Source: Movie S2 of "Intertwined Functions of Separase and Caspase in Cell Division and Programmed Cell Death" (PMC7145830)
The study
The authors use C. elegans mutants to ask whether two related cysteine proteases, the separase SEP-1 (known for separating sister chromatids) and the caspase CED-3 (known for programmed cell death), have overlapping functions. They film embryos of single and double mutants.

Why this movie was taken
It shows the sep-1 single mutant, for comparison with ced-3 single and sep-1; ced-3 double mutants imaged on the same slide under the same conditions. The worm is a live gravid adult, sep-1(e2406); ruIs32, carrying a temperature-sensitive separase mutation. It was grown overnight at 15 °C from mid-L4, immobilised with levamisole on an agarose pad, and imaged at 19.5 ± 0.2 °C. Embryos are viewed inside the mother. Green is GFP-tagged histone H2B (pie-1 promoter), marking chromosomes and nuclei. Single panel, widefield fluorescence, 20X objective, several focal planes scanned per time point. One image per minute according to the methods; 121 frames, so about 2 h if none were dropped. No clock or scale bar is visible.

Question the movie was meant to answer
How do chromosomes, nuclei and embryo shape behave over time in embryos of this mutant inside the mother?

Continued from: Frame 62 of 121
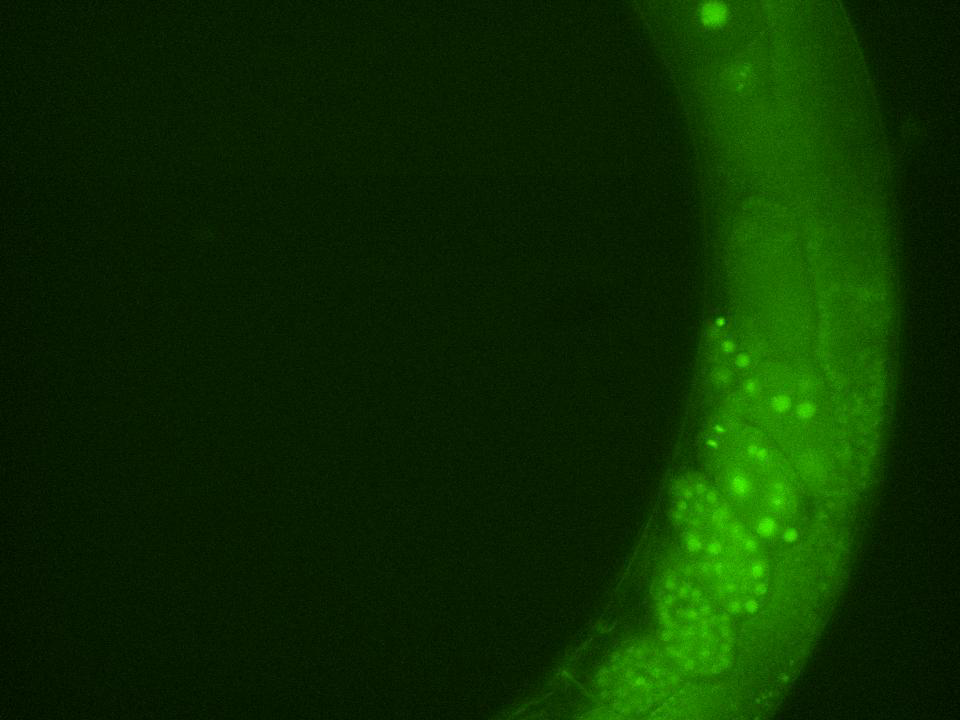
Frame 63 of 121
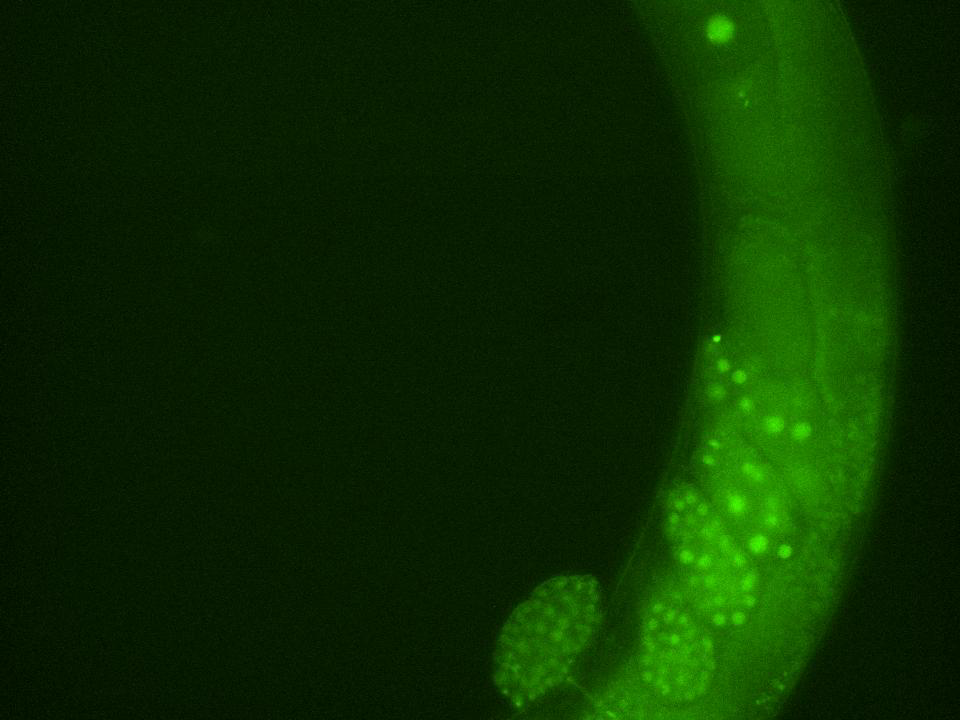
The uterus has laid its oldest visible embryo. The many-celled embryo that lay nearest the vulva a minute ago is now outside the mother, and those behind it have shifted slightly in the same direction. Egg laying needs vulval and uterine muscle contraction. Levamisole activates nicotinic receptors on body-wall and vulval muscle, so the drug may have prompted this expulsion.

The laid embryo keeps a smooth, continuous outline, with one slightly angular end, and its many small nuclei remain enclosed. Its eggshell therefore withstood this squeeze without visible rupture. Separase helps build that shell, but this one was probably made before filming, at 15 °C, so it says little about shell assembly at 19.5 °C.

In the former four-cell embryo, a trailing pair of chromatin bars has moved slightly apart and become rounder, consistent with late anaphase to telophase. The maturing oocyte's chromosomes remain discrete dots on the gonad side of the spermatheca, so ovulation has not yet happened.

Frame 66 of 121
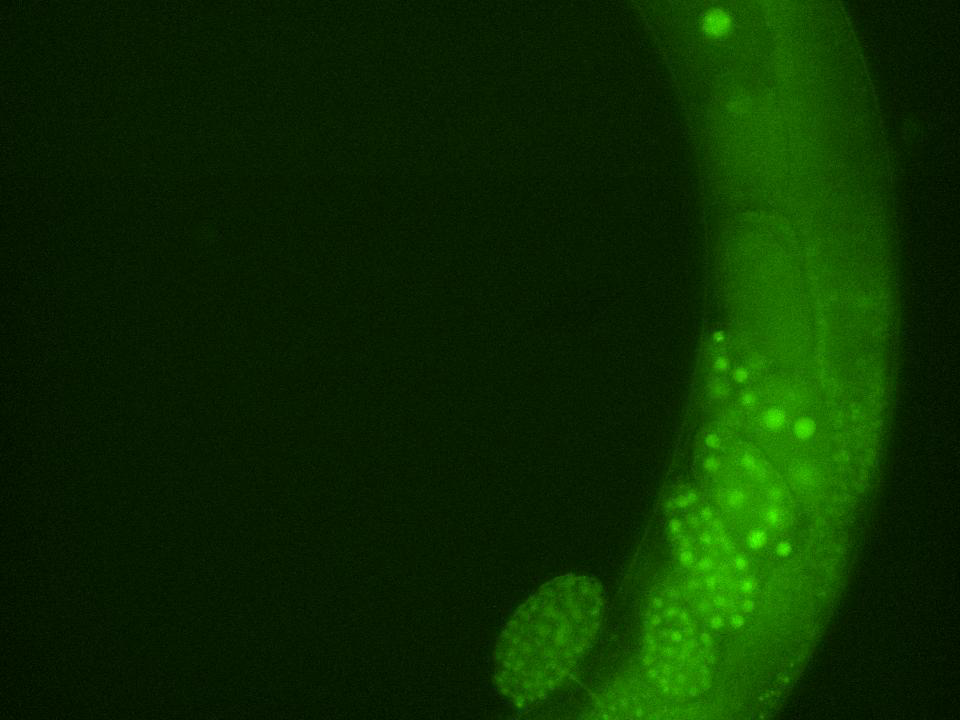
The embryos are mostly leaving mitosis. In the next younger embryo, the presumed AB daughters are rebuilding interphase nuclei: both have swollen into larger, smooth discs over three minutes, as expected when chromatin decondenses and nuclear envelopes import protein. In the former four-cell embryo, the trailing pair of bars has rounded into two small, separate nuclei that continue to move apart, completing the anaphase seen earlier without a resolved bridge. Separation followed by nuclear reassembly again suggests that enough separase activity remains, although a few mis-sorted chromosomes would be invisible.

The maturing oocyte's chromosomes gathered from discrete dots into a tighter spot over about two minutes, then looked blurred in this last minute. The blur lies where the spot was, and nothing has entered the uterus, so a change of focus explains it better than ovulation; the next oocyte's intact nucleus has not advanced.

The laid embryo keeps its smooth outline. Small nuclear rearrangements there and in the older embryos could reflect focus, so I would not call them divisions.

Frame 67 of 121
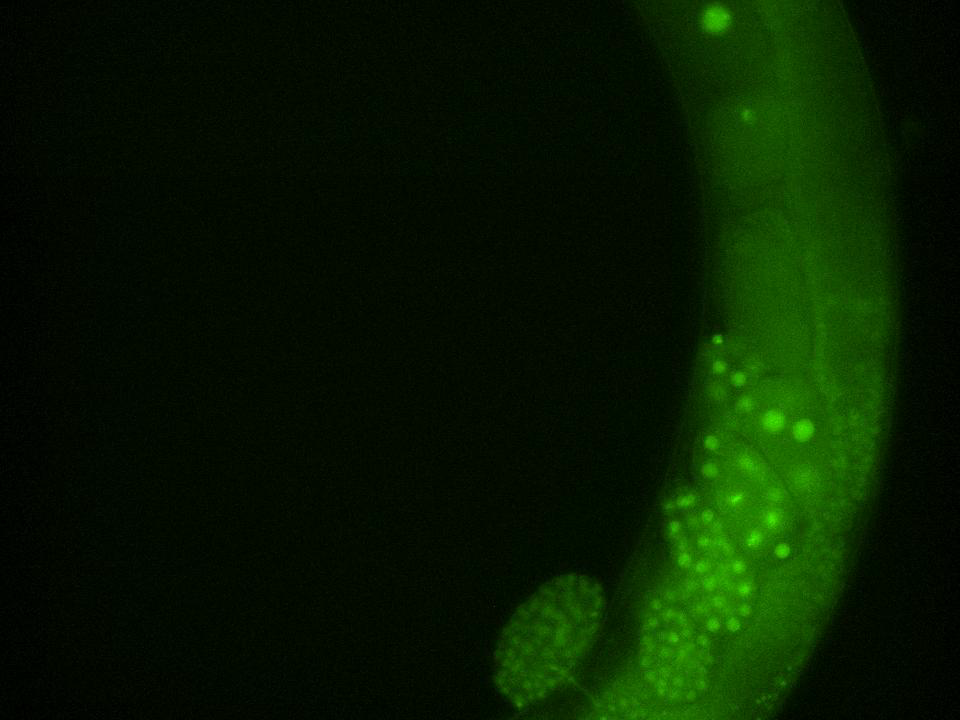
In the former four-cell embryo, the next group of cells is entering mitosis after the AB-lineage wave. One nucleus, blurred and round a minute ago, is now a sharp, narrow chromatin bar, consistent with metaphase alignment. The larger nucleus of the presumed C/P3 pair has become an uneven, elongated mass, probably condensing chromosomes, while the smaller one stays round. In wild type, MS and E divide after the AB cells, then C, with P3 later still. The order fits if the bar belongs to an EMS daughter, about 20 minutes after EMS divided, but its lineage is uncertain. Separase's step in these cells is still ahead.

The next younger embryo's AB daughters remain in interphase.

The maturing oocyte's chromosomes are again in focus as one compact cluster, slightly nearer the spermatheca. The cell still awaits ovulation, its chromosomes probably gathering on the meiotic spindle.

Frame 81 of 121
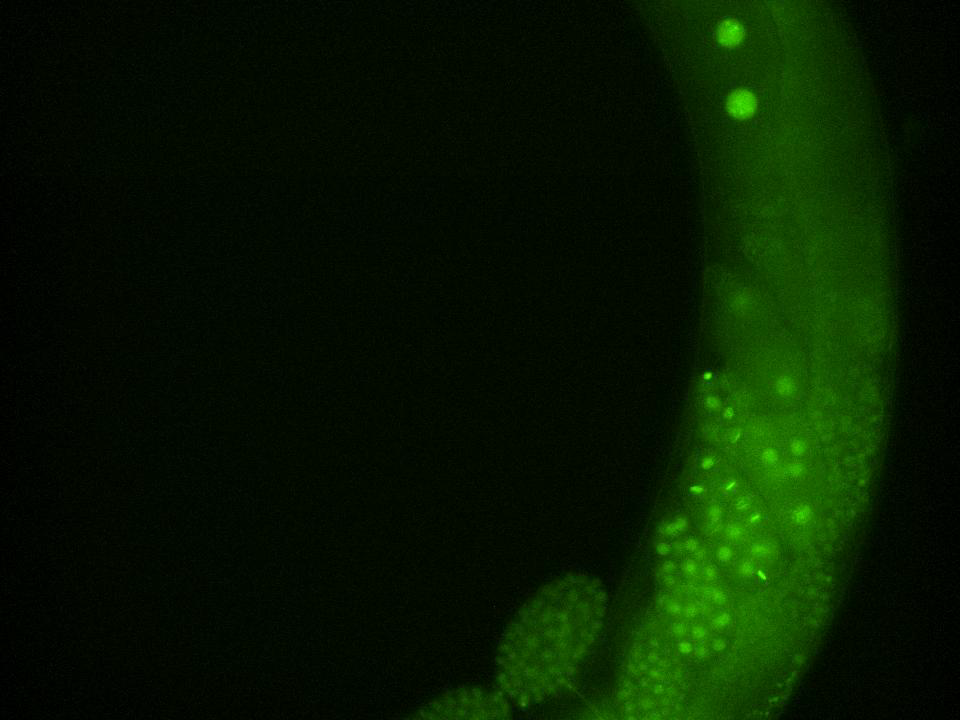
The proximal oocyte has probably been ovulated. Its chromatin slid toward the spermatheca over about five minutes and vanished from view as the next oocyte, nucleus intact, advanced. The egg ovulated before it now shows two growing, diffuse nuclei near opposite ends, most likely sperm and oocyte pronuclei forming after meiosis.

In the embryo beside it, both AB daughters condensed into grains, then compact clusters or bars. Both split in nearly the same minute, about 20 minutes after AB; one pair is clear, the other partly overlaps. A larger nucleus toward the opposite end, presumably EMS, is only now condensed, so it trails as expected.

In the former four-cell embryo, an EMS-lineage bar and the presumed C cell's bar separated, and several sharp bars now mark another mitotic wave, though some may belong to overlapping neighbours. The small presumed P3 nucleus has only now formed a bar, some 30 minutes after P2, matching the germline lineage's slow clock. Visible separation still works.

A second many-celled embryo has been laid within the last minute, its visible outline smooth.

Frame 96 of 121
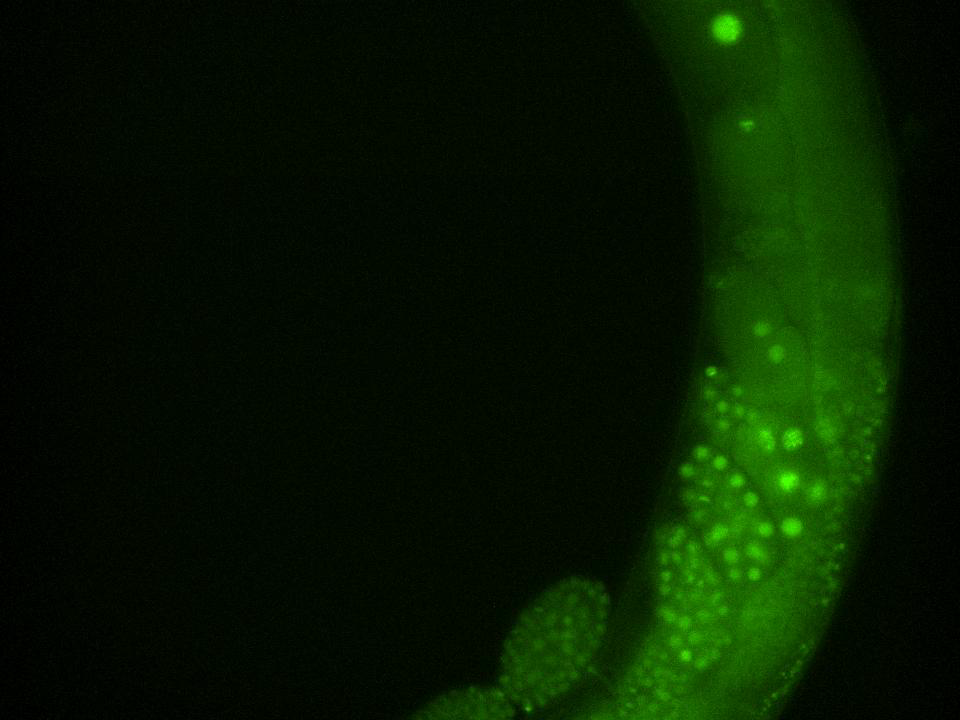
A newly formed zygote has completed its first mitosis, from meeting of the pronuclei to new nuclei, in about 10 minutes. The pronuclei moved together, condensed into adjacent grainy masses, formed a single bar, then split into two sets that rounded and dimmed. SEP-1 therefore probably still supports chromatid release in an egg ovulated during filming at 19.5 °C, not just in older embryos. The daughters are still close; a tilted spindle could explain this, and no furrow is resolved.

In the next embryo, presumed EMS split after the AB daughters, and presumed AB-lineage nuclei are grainy again, entering their next mitosis. The older embryo's bars separated and rounded together; presumed P3 also divided, probably into P4 and D. A brief mitotic burst passed through part of an embryo nearer the vulva.

The proximal oocyte's nucleus faded to discrete dots, its third breakdown about 30 minutes apart. Laid embryos remain smooth.

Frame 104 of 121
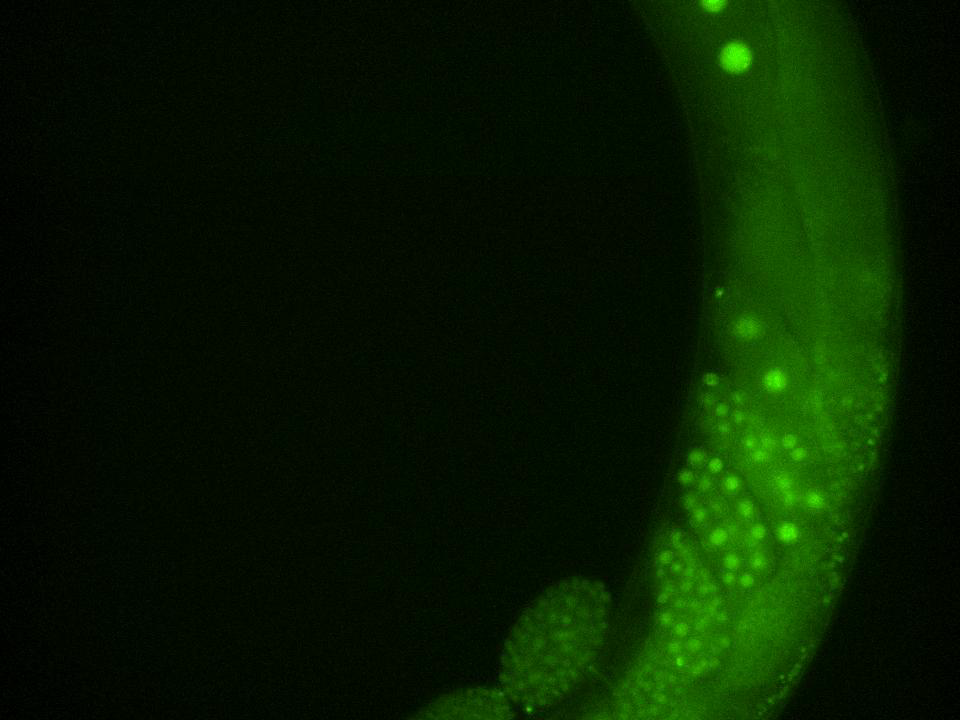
In the presumed eight-cell embryo, two sister AB-lineage cells have completed another mitosis almost in step. Their grainy chromosomes aligned into bars within about three minutes, split into paired sets a minute or two later, then moved apart and rounded up. A third nearby nucleus also formed a bar and separated about a minute later, while neighbouring nuclei stay round, so lineage timing persists. No lasting bridge is resolved, again suggesting adequate separase function.

In the newest embryo, the daughter nuclei have swollen and roughly doubled their separation. This fits re-forming nuclei centring in two cells, and makes failed first division less likely. The nucleus near the polar body looks broad and soft, while the farther one is brighter and grainier. Early condensation is possible, but AB should lead, so focus may explain it.

The third mature oocyte has been ovulated: its chromosomes slipped into the spermatheca, reappeared as a compact spot on the uterine side about four minutes later, then faded. Smooth cytoplasm has replaced the faint speckled spermathecal patch, and the next oocyte, nucleus intact, advanced.

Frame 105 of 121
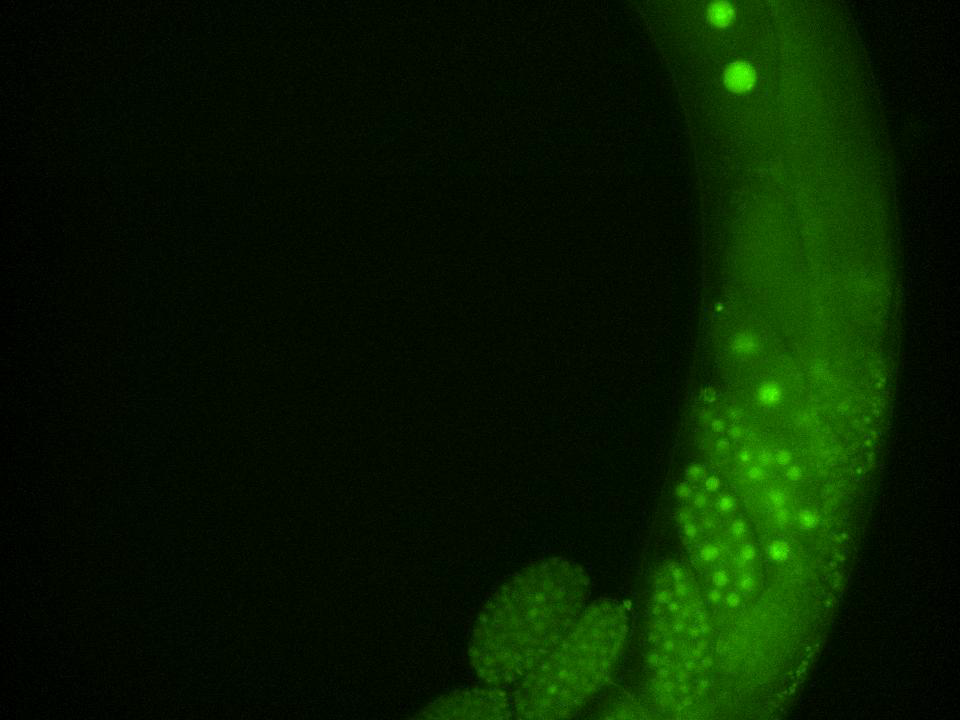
The uterus has expelled a third embryo through the vulva within about a minute. The many-celled embryo that was nearest the vulva now lies outside beside the two laid earlier, and the embryos and oocytes behind it have all moved toward the vulva. Vulval and uterine muscle contraction probably drove this, perhaps aided by levamisole. The laid embryo keeps a smooth outline and enclosed nuclei, so its shell shows no visible rupture, but it probably formed before filming and cannot test shell assembly at 19.5 °C.

A rounded outer edge has become clearer around the smooth cytoplasm between the next oocyte and the two-cell embryo. This supports a newly ovulated egg there, although its chromatin is now out of focus.

In the two-cell embryo, the nucleus near the polar body stays blurred but no wider than a minute ago, while its sister stays bright and grainy; the first lies out of focus and has not visibly entered mitosis. The compact dot beside the small embryo, probably a polar body, now looks like a small ring, so its chromatin may be dispersing, although focus could contribute. In the next embryo, the AB-lineage daughters stay separate and rounded, and one larger nucleus is grainy, perhaps entering prophase.

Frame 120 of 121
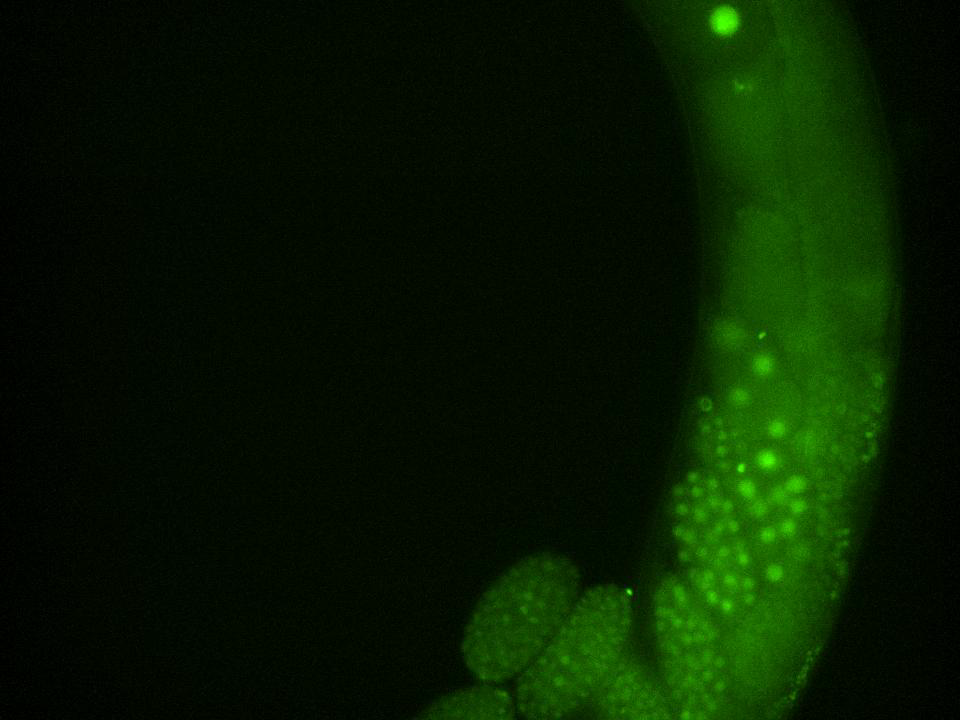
The newest embryo has completed its second mitotic round, AB slightly ahead of P1. The broad nucleus near the polar body faded to a haze, as in nuclear envelope breakdown, and became a compact mass while its sister was still grainy. The sister broke down about two minutes later, formed a bar and split within about three minutes. AB's compact mass then swelled beside a deep, blurred partner, so AB probably divided along the line of sight. All the masses now swell into nuclei. Separase therefore still appears sufficient for visible separation in an egg ovulated during filming.

In the next embryo, two cells formed bars and divided. The older neighbour then produced a scattered run of bars and now holds more, smaller nuclei.

The proximal oocyte's filled nucleus dimmed around bright dots, then left only sparse chromosomes, the fourth nuclear envelope breakdown at roughly 30-minute spacing. The presumed new egg's rounded edge is clearer, but its chromatin remains unidentified. Another many-celled embryo appeared beside the laid ones within a minute and lies at or just through the vulva; visible outlines stay smooth.

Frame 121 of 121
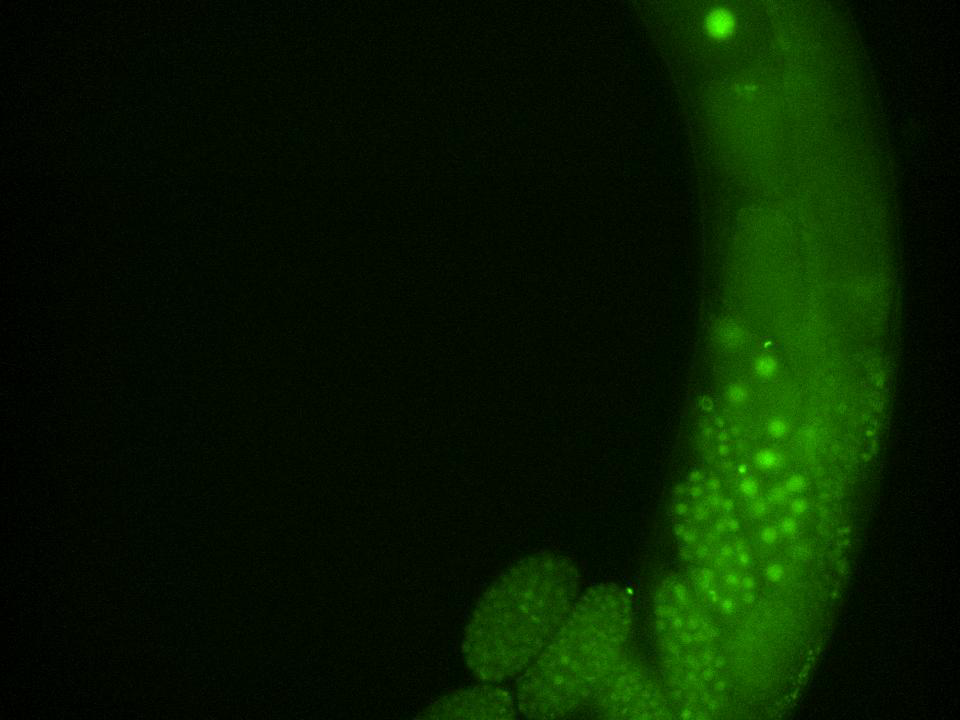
The embryos are mostly in interphase in this last minute, with one late division starting. In a many-celled embryo nearer the vulva, a round, soft nucleus has sharpened into a small grainy bar, consistent with condensed chromosomes aligning. Its separase-dependent step lies beyond the movie. The newest embryo's four nuclei stay round and separate, so both its divisions have ended in stable nuclear reassembly.

The maturing oocyte's chromosomes have rearranged from an uneven cluster into a short row of dots, probably gathering for the meiotic spindle. Ovulation has not begun, and the next oocyte keeps its intact nucleus.

Over about two hours, this mutant kept ovulating, dividing in lineage order and laying embryos with smooth outlines. SEP-1 therefore probably retains enough activity at 19.5 °C for visible chromatid separation, giving the double mutant a mild baseline. Small segregation errors, shell permeability and later viability remain untested here.

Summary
Oocytes mature, are ovulated and divide as they pass toward the vulva, with H2B-GFP following their chromatin. This production line kept running for about two hours. Proximal oocytes lost their nuclear envelopes near 28, 60, 89 and 116 min, so maturation recurred roughly every 30 min, and ovulated eggs entered the uterus near 11, 42, 71 and 100 min.

One zygote aligned its chromosomes by 1 min and separated them by 5 min. Its presumed AB and P1 nuclei divided in sequence by 28 min, then its ABa/ABp, EMS and P2 nuclei by about 50 min. An egg that entered the uterus near 42 min showed pronuclei by 80 min, completed its first mitosis by 95 min and its second by 119 min. Across these divisions, daughter chromatin repeatedly decondensed into rounded nuclei, indicating mitotic exit.

Many-celled embryos were laid at about 62, 80 and 104 min, with a fourth at or through the vulva at about 115 min. Their visible outlines stayed smooth.

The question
In this mutant, chromosomes condensed, aligned and visibly separated, then rebuilt rounded nuclei, with no persistent bridge resolved. Frames 2–14 and 29 show this in the first zygote, frames 48–62 and 81–104 in later divisions, and frames 81–120 in an egg ovulated during filming. Embryo outlines stayed smooth through laying (frames 63, 81, 105 and 121).

The movie answers the question clearly for gross behaviour but only partly overall. SEP-1 probably retains enough activity at 19.5 °C. In other work this allele mainly impairs cortical granule exocytosis and affects segregation little (PMC5919728), so visible separation is a weak test of it. Small segregation errors, furrows, granule release and shell permeability were not resolved. In the study's double-mutant movie at the same temperature, many embryos are misshapen with clumped or few nuclei, so failure of that size would have been visible here. This movie alone cannot show overlap with CED-3.

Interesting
First, the visible layings came 18, 24 and about 11 min apart, faster than ovulation at about 30 min, so the uterus was losing embryos faster than it gained them. Levamisole may drive this. The timing is fairly secure, the cause speculative, and earlier layings out of view are possible. Dose changes and calcium imaging of vulval muscle would test it.

Second, presumed lineage clocks persisted: AB led P1, and P3 divided some 30 min after P2. AB divided about 20 min after the first anaphase, close to the roughly 19 min in the ced-3 single-mutant movie. Reduced separase may leave fate-linked timing intact. I am moderately sure of the order, less so of cell identities. Confocal lineage tracing against wild type at 19.5 °C would detect small delays.

Third, compact chromatin, probably a polar body, stayed bright beside one young embryo until about 100 min, then widened and became a small ring by 104 min (frame 105) that lasted to the end. Histone disperses within the phagosome once an engulfed polar body's membrane breaks (PMC11581207), which could give this change; defocus could mimic a ring, so confidence is moderate at best. Confocal imaging with membrane and phagosome markers would test it.

